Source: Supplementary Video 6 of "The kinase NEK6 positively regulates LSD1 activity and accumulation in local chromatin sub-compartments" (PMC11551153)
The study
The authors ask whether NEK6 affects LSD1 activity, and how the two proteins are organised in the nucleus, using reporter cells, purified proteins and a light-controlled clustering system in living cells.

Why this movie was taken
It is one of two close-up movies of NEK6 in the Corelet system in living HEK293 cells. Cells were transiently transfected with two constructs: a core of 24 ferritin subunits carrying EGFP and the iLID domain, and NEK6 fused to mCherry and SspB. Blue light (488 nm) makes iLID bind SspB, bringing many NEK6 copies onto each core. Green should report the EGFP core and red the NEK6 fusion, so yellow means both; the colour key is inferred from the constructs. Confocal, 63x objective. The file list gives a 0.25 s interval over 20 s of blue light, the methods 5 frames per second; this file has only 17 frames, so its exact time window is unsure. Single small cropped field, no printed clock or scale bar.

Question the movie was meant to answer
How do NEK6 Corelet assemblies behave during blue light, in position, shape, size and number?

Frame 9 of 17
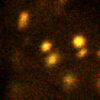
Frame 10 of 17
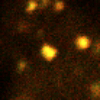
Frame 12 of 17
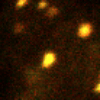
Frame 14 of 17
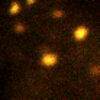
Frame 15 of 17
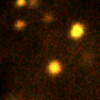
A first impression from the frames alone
Two separate assemblies become one lasting body, the best fusion event in the movie. Frame 9 shows two foci with a gap. Frame 10 shows one larger body midway between them, stretched roughly along their joining line, and the notes measured its core and NEK6 signals within a tenth of the pair's sum. It does not visibly split in the next seven frames. Coalescence of loaded cores is the natural inference, but the contact itself falls between frames and clipped centres make the sum a lower bound. Lasting adhesion of two gel-like clusters, still unresolved, would give the same record.

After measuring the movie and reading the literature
Two light-made protein droplets join into one
In one event in this movie, two small light-induced NEK6 clusters in a cell nucleus become a single body that stays together for the remaining eight frames, and this is the fusion event the authors themselves print in their Figure 5d.

What could not be tested comes first: whether the contents mix, and whether the partners lie at one depth. The movie has no z-stack and its bright centres are clipped.

In these cells blue light loads many NEK6 copies onto ferritin cores, and the loaded cores gather into bright nuclear bodies. The question was whether two of these bodies become one between frames 9 and 10. I have one such event in this movie to judge.

In frame 9 two foci lie 14 pixels apart with a dark valley between them. In frame 10 one body sits between their positions, with 1.02 times the pair's core (green) signal and 0.88 times its NEK6 (red) signal. It stays single in 8 of 8 frames to the end, and its green signal never returns to a single partner's level.

Some of the first reader's support is weak. An undisturbed neighbour varies up to 1.7-fold in green. Of 13 close pairs in the movie, 12 leave one spot in the next frame, and 3 of those 12 match the pair's sum within a tenth. Several are probably bodies leaving focus: in 4 the signal falls to about half or less. The frame-10 stretch is no larger than that of ordinary bodies, and the merged body is elongated again in frame 12.

What carries the claim is lasting union plus the paper's own figure. The left strip of Fig. 5d shows this field: panel 1 is frame 9 and panel 3 is frame 10, matched by eye. Panel 2, absent from the file, shows the two foci in contact as a dumbbell, and panel 4 is round. The contact was therefore recorded, and the file seems to skip frames. I put coalescence at 88%; lasting adhesion of an unresolved pair is the main rival.

The other NEK6 close-up, Video 7, gives one more case (frames 15-16, single in 6 of 6 frames, green 0.76-0.80 of the pair). It also gives a warning: two foci in frame 3 look like one wide body in frame 4 and are two again in frame 5. A single merged frame is not proof. In the LSD1 movie I saw irregular patches and no clear fusion by eye, but tracked nothing.

The authors report the event as fusion and as liquid-like coalescence. Supplementary Fig. 5 adds no NEK6 fusion. In FUS Corelets, collisions nearly always end in coalescence. The finding is real, correctly read and already printed.

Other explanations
1. Lasting adhesion of gel-like clusters, unresolved: about 7%. For: mixing untested; the body is elongated again in frame 12 (1.38-1.45). Against: near-round in frame 11 (1.06) and the dumbbell, lumpy, round order in Fig. 5d.
2. Overlap at different depths: about 3%. For: focus changes signal up to 1.7-fold; Video 7 frames 3-5 show one wide body that separates again. Against: here no separation in 8 of 8 frames while the body moves across the field.
3. One partner leaves focus while the other brightens: about 2%. For: this probably explains several of the 12 one-spot outcomes, where the signal falls to 0.36-0.54 of the pair in 4. Against: position between the two, lasting doubled signal, contact panel.
4. Splice or display artefact: does not create the event, since Fig. 5d shows it independently; skipped frames only hide the contact.

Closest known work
Nearest: PMC11551153 (source, opened) prints this same event; left over is only the intensity sum and persistence count. PMC10104779 (opened): FUS Corelets in nuclei, 'collisions nearly always result in coalescence'; same system and behaviour, different protein. PMC12254321 (opened): FUS Corelets in U2OS nuclei, growth attributed to Brownian-motion-driven coalescence; different protein and cell. PMC8924372 (opened): viral UL112-113 foci fuse and round up over minutes, and its IDR forms Corelets; different protein, slower. PMC11574006 (opened): nucleoli and speckles fuse in squeezed nuclei, FUS Corelets used as probes. PMC6724719 (tried): not in the open collection.

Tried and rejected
Gaussian fits with a saturation cap: integrals drift with the fitted background (4 to 42), so fixed apertures were used. Elongation as proof: rejected, ordinary bodies are as elongated. Signal sum within 10% as proof: rejected, 3 of 12 one-spot outcomes meet it. One spot left after a close pair as proof: rejected, 12 of 13. Spot counts as contrast with LSD1: rejected, they fall in both movies (143 to 97 from frame 4 in NEK6, 126 to 89 in LSD1). Search for the original Corelet paper: nothing usable.

